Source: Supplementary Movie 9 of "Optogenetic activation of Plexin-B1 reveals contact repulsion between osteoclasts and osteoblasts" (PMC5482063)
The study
The authors build optoPlexin, a light-controlled version of the guidance receptor Plexin-B1, to study signalling between bone cells. It joins the plant photoreceptor Cry2, a fluorescent protein and the intracellular part of Plexin-B1. Its partner, CIB1-CAAX, is anchored at the plasma membrane and is not shown here.

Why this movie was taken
It is part of the basic test of the tool, in COS-7 cells expressing mCherry-optoPlexin and CIB1-CAAX. Grey level is mCherry, seen by TIRF, which excites only about 200 nm next to the coverslip. Left (WT): optoPlexin with normal Cry2. Right (D393A): a Cry2 point mutant at the amino acid that donates a proton to its light-absorbing cofactor, FAD. The text calls the right panel D387A, another Cry2 mutant; the printed label is followed here. Whole cells receive 440 nm pulses (50 ms, every 10 s). The clock, read as min:s, runs from -01:30 to 01:50 over 21 frames, about 10 s apart; zero is presumably the start of blue light. Scale bar probably 10 µm, as in the related figure.

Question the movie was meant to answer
Does the mCherry signal near the coverslip change with blue light, when and where, and how do the two panels compare?

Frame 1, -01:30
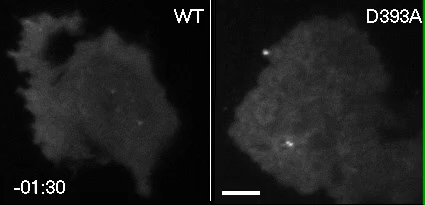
Each COS-7 cell is resting in the dark, with WT optoPlexin apparently free in the cytosol. The tool has two parts: mCherry-optoPlexin, which is soluble and carries Cry2 plus the Plexin-B1 intracellular region, and CIB1, held at the inner face of the plasma membrane by its CAAX lipid anchor. From other work, blue light excites Cry2's FAD, and the photoreceptor then changes shape, binds CIB1 within seconds and also self-associates. Recruitment should therefore concentrate Plexin-B1's signalling region at the membrane, where B-type plexins act on R-Ras and, through bound PDZ-RhoGEF and LARG, on RhoA (PMC4138210). D393A removes the proton donor to FAD, but it may not leave Cry2 simply 'off': in HEK293T cells, Cry2 D393A already sits on CIB1-bearing membrane in the dark and gains nothing with light (PMC12212125). If the label is right, this control could start out bound.

TIRF reads mCherry only near the coverslip, so the dim, fairly smooth signal fits dilute cytosolic protein but cannot exclude protein already on the basal membrane, least of all in the D393A cell. The WT cell is brighter along its ragged, protruding side and dimmer centrally, probably because membrane and cytosol lie closer to the glass there. The few puncta, brightest in and beside the D393A cell, exist before any stimulation, so they are not light-induced clusters; they may be aggregates or vesicles.

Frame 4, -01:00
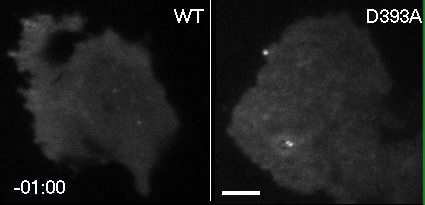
Both cells hold close to their resting state: over these 30 s optoPlexin near the basal membrane rises by only about 3% in the WT cell and falls by about 2% in the D393A cell. This steadiness matters because mCherry is being imaged throughout. Its excitation, presumably yellow-green, should be absorbed poorly by dark-state FAD, so imaging drives little if any Cry2 onto CIB1; the small WT creep could equally be focus drift or a slight settling onto the glass. Any dark binding is therefore either low or already at a nearly steady level, and the second possibility is a real one for the D393A mutant.

The WT cell keeps its spiky margin, with no contraction that would suggest Plexin-B1 signalling. The D393A cell is already spreading: its outer flank advances about 2 µm and its blunt corner somewhat less, probably by ordinary lamellipodial protrusion. The bright puncta of the D393A cell stay in place, as expected for stable aggregates or structures attached near the membrane rather than freely diffusing protein. The faint mottling inside this cell shifts from frame to frame without a trend, perhaps from noise or small changes in membrane-to-glass distance.

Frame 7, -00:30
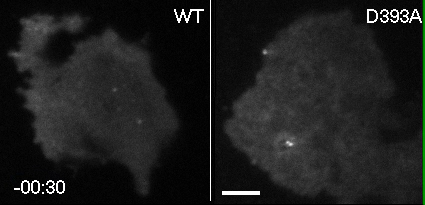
Both cells are still in their dark state: optoPlexin near the basal membrane has crept up by only about 5% in the WT cell since -01:30, and has not risen in the D393A cell. For WT Cry2, this extends the nearly flat baseline to about a minute, so a later steep rise would be hard to blame on slow drift or on the mCherry imaging.

The D393A cell keeps spreading. Its margin advances about 1 µm at the blunt corner nearest the WT cell and nearly 2 µm on the opposite flank, probably through actin-driven lamellipodial protrusion, with no blue light needed. The punctum at its edge loses about a third of its brightness, mostly in one step, and shifts slightly, while the pair inside the cell stays put and does not dim. The edge punctum therefore looks less fixed than I suggested earlier; because the internal pair holds its brightness, it is more likely lifting out of the evanescent field with the moving margin than bleaching. One small WT punctum becomes clearer, perhaps a vesicle or aggregate moving closer to the glass.

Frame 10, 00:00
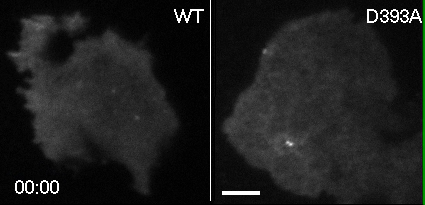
Neither cell has recruited optoPlexin to the basal membrane by time zero. The WT signal is still dim and diffuse, only about 7% above its level at -01:30 after a slow, even creep, so the dark baseline now spans 90 s. If blue light starts here, this image was probably taken before or just as the first pulse arrived, leaving too little time for Cry2 to bind CIB1; the next frames are the real test.

Slow background movements continue. One WT punctum drifts roughly 1 µm, while the one that had brightened dims back to its first level. That rise and fall fits mobile vesicles or small aggregates passing in and out of the evanescent field better than lasting settling, and better than bleaching, which would not brighten them first. A dark wedge near the WT cell's lower margin deepens slightly, perhaps where the membrane lifts from the glass. The D393A cell spreads about 1 µm further along its outer flank, and its edge punctum keeps fading while the internal pair stays put. Because these shifts began in the dark, they should not be credited to Plexin-B1 signalling.

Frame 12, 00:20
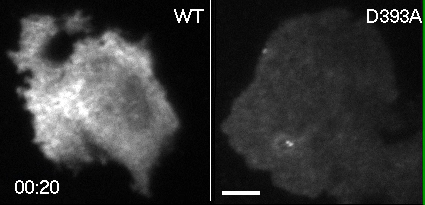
The WT cell is now recruiting optoPlexin to its basal membrane. The mCherry signal rises across nearly the whole footprint, to about 1.8 times its resting level by 00:10 and 3.2 times by 00:20, as expected if each blue pulse adds photoactivated Cry2 that binds CIB1-CAAX; Cry2 self-association may strengthen retention. The outline barely changes and the dark wedge persists, so protein has probably moved from the cytosol to the membrane, rather than the cell settling onto the glass.

Recruitment is uneven. It is strongest, about fivefold, in a mottled inner region toward the ragged side. Within the cell body it is weakest in an oval on the opposite side, possibly beneath the nucleus, at about 2.5-fold. The separate ragged lobe and the narrow tail gain only about twofold or less, although the lobe was among the brightest regions at rest. Thin cytosol, which holds little optoPlexin to supply the membrane, could explain all three; membrane-to-glass distance or uneven CIB1 could also contribute.

The D393A cell shows no comparable gain, at most about 5%. Its mutation thus abolishes the visible response to light, but this could mean Cry2 that cannot be switched on or, as D393A behaves in HEK293T cells (PMC12212125), Cry2 already bound in the dark. Its CIB1 level is not visible either. The WT cell has not contracted, so recruitment is evident but downstream Plexin-B1 signalling is not.

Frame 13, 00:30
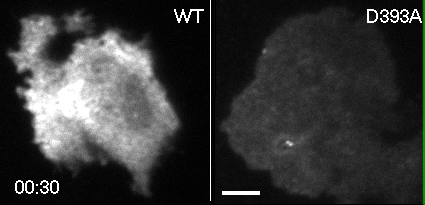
The WT cell keeps loading optoPlexin onto its basal membrane, as each further pulse presumably renews the pool of photoactivated Cry2 able to bind CIB1-CAAX. The step is already smaller than the last: the signal rises about 16% in these 10 s, reaching roughly 90% of its rise if the display is linear. The gain is widespread. The separate bright patches of the inner region merge into one, the band along the margin near the lobe brightens strongly, and the oval, possibly beneath the nucleus, gains about 17%, in step with the rest of the cell although it stays dimmer. Where the patch clips to white, its true gain and any fine clustering are hidden.

The cell is not simply amplifying its resting pattern, because the ragged lobe, among the brightest regions in the dark, has gained least in proportion. This favours local supply, thicker cytosol providing more optoPlexin to the membrane below, with uneven CIB1 or contact with the glass as alternatives. Cry2 self-association could add to it, but no new discrete clusters are resolved. Small rounded dim spots now stand out, perhaps where membrane lifts or organelles exclude cytosol.

The D393A cell remains close to baseline. The WT outline still shows no contraction.

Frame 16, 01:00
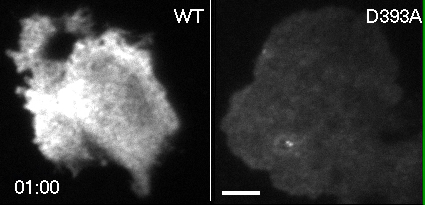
The WT cell is still accumulating optoPlexin at its basal membrane, but more slowly than in the first 30 s of light. The cell as a whole gains about 9%, nearly all by 00:50. As pulses presumably continue, recruitment is probably running short of cytosolic optoPlexin or free CIB1. Balance with release is less likely to set the level, because in another Cry2-CIBN tool recruitment took under 10 s but dissociation about 5 min (PMC5309899). Clipping hides the kinetics in the brightest region, which now reaches the ragged side.

The oval gains about 16%, more than the cell as a whole, and contrasts less with its surroundings. Membrane there can evidently hold optoPlexin; delivery may be slower, through a thin cytosolic layer beneath the nucleus or by lateral diffusion of bound complexes.

The gap between the ragged lobe and the cell body changes shape: it lengthens by less than 1 µm along one axis while its inner border closes in by about 1 µm, and the neck of cell beneath it stops brightening while other regions gain. This could be local remodelling or lifting from the glass; the overall footprint holds, so it is weak evidence for Plexin-B1 signalling. The D393A cell stays close to baseline while its outer flank keeps protruding, so it remains motile without detectable recruitment.

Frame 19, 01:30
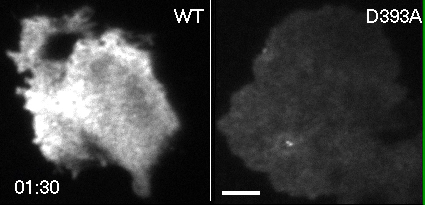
The WT cell has reached a plateau: optoPlexin stays high across the basal membrane, about four times its resting level, and changes by no more than 1% after 01:00. The clipped patch even breaks up slightly around small dim spots, perhaps with some bleaching or local membrane lifting. Because Cry2-CIB1 pairs release slowly in related tools, a plateau this early more likely marks an exhausted supply of optoPlexin or CIB1 than a balance with release.

Beneath the flat total, the distribution still shifts. The possibly nuclear oval and the cell body around it keep gaining, the oval by about 5%, while the neck beneath the gap and a rounded zone near the opposite margin lose about 5 to 6%. Bound complexes may be spreading laterally along the membrane, with local lifting where signal falls.

The WT periphery changes little. The gap beside the ragged lobe lengthens only slightly, the dark wedge near the lower margin darkens a little, and the spiky tips and notches stay put as if still attached. The footprint does not shrink, so early Plexin-B1 output through RhoA-driven contractility is not evident at the cell scale; local retraction, lifting and ordinary ruffling would look similar in TIRF.

The D393A cell still recruits nothing detectable and creeps outward along its outer flank. One cell per condition cannot establish a difference in signalling.

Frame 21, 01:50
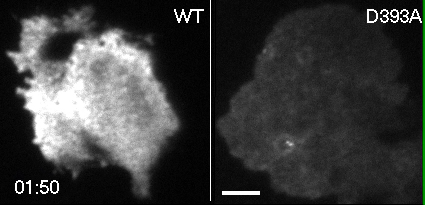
The WT cell holds its plateau: optoPlexin stays dense at the basal membrane, with no further gain overall in these 20 s. If pulses are continuing, one partner is probably nearly used up, with slow Cry2-CIB1 release replaced by rebinding. The possibly nuclear oval is an exception, rising about another 5%, so redistribution along the membrane, or slow delivery beneath a nucleus, appears to continue after the total has levelled. The two dim spots in the clipped patch keep their positions, so they more likely mark fixed sites, such as an organelle near the membrane or a local gap from the glass, than the start of the patch breaking up, as I suggested at 01:30.

The WT periphery changes little. The gap beside the ragged lobe stays open but no longer clearly changes shape, the neck beneath it dims slightly further, and the spiky tips remain in place, so sustained contraction driven by Plexin-B1 is not shown.

The D393A cell still recruits nothing detectable after nearly two minutes, while its margin keeps remodelling slightly. Recruitment thus follows blue light within about 10 s only in the WT cell. This shows that the response depends on an intact Cry2 photoreceptor site, but not whether the mutant is unbound or, as known for D393A in HEK293T cells (PMC12212125), bound from the start; its CIB1 expression is also unverified.

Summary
OptoPlexin works by relocation: blue light excites Cry2's FAD, Cry2 binds membrane-anchored CIB1-CAAX, and the Plexin-B1 intracellular region is carried to the plasma membrane, where plexins normally act on small GTPases. This chain is known from other work; the movie shows only mCherry near the coverslip. From -01:30 to 00:00, both COS-7 cells keep a dim, diffuse signal; WT creeps up about 7%, so imaging alone drives little or no recruitment. In the WT cell, optoPlexin reaches about 1.8 times its resting level by 00:10, is half recruited near 00:15 and about 90% recruited by 00:30, then levels off at about fourfold from 01:00 to 01:50. One partner has probably run short, since release takes minutes in a related tool (PMC5309899); clipping hides the kinetics where signal is highest. Recruitment covers nearly the whole footprint, strongest in the inner region toward the ragged side, weakest in proportion in the lobe and tail, and delayed in an oval, possibly beneath the nucleus. The D393A cell gains at most about 5%, although its margin spreads throughout, in dark and light. The WT edge remodels locally from about 00:30, without whole-cell contraction.

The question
Yes for WT: optoPlexin accumulates near the coverslip within about 10 s of time zero, across most of the footprint but unevenly. Compare -01:30 and -00:30 with 00:20, 01:00 and 01:50. The D393A cell shows no such gain in the same frames. The movie answers the when, where and comparison clearly for these two cells. It answers the mechanism partly: the response needs an intact Cry2 photoreceptor site, but a flat signal has two readings. Cry2 D393A was found at CIB1-bearing membrane already in the dark, with no further response to light, in HEK293T cells (PMC12212125), so the mutant here may be bound rather than unable to bind. Which mutant it is (D393A or D387A) therefore matters. There is also one cell per condition, CIB1-CAAX is unseen, and light onset at zero is presumed. Reversibility and Plexin-B1 signalling are not tested.

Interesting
First, the WT oval gains less than its surroundings at first (about 2.5-fold against 3.2 by 00:20), then keeps rising to 01:50 after the cell as a whole has levelled off. Thin cytosol beneath a nucleus could slow optoPlexin supply, with bound complexes diffusing in later. The lag is clear, the cause a guess. A nuclear stain, labelled CIB1 and FRAP inside and outside the oval would test it.

Second, the gap beside the WT ragged lobe changes shape, mostly between 00:30 and 01:00, and the neck beneath it dims by about 9% from 00:30 to 01:50, while the D393A cell protrudes as it did before light. This could be early RhoA-driven retraction or weakened adhesion, but lifting or ruffling would look similar; confidence is low. Many cells, a membrane marker, a RhoA sensor and a signalling-dead Plexin-B1 would separate these.

Third, a faint ring about 5 µm across surrounds the D393A cell's internal puncta from the first frame, before light. It may be a vesicle or a local membrane structure holding aggregated optoPlexin; Cry2 D393A can form puncta in the dark (PMC12212125), but a few occur in the WT cell too. The ring is fairly clear, its identity unknown. Endosomal, lysosomal and macropinosome markers, with mCherry alone as control, would help, and a cytosol-to-membrane profile by confocal would show whether this mutant starts out bound.

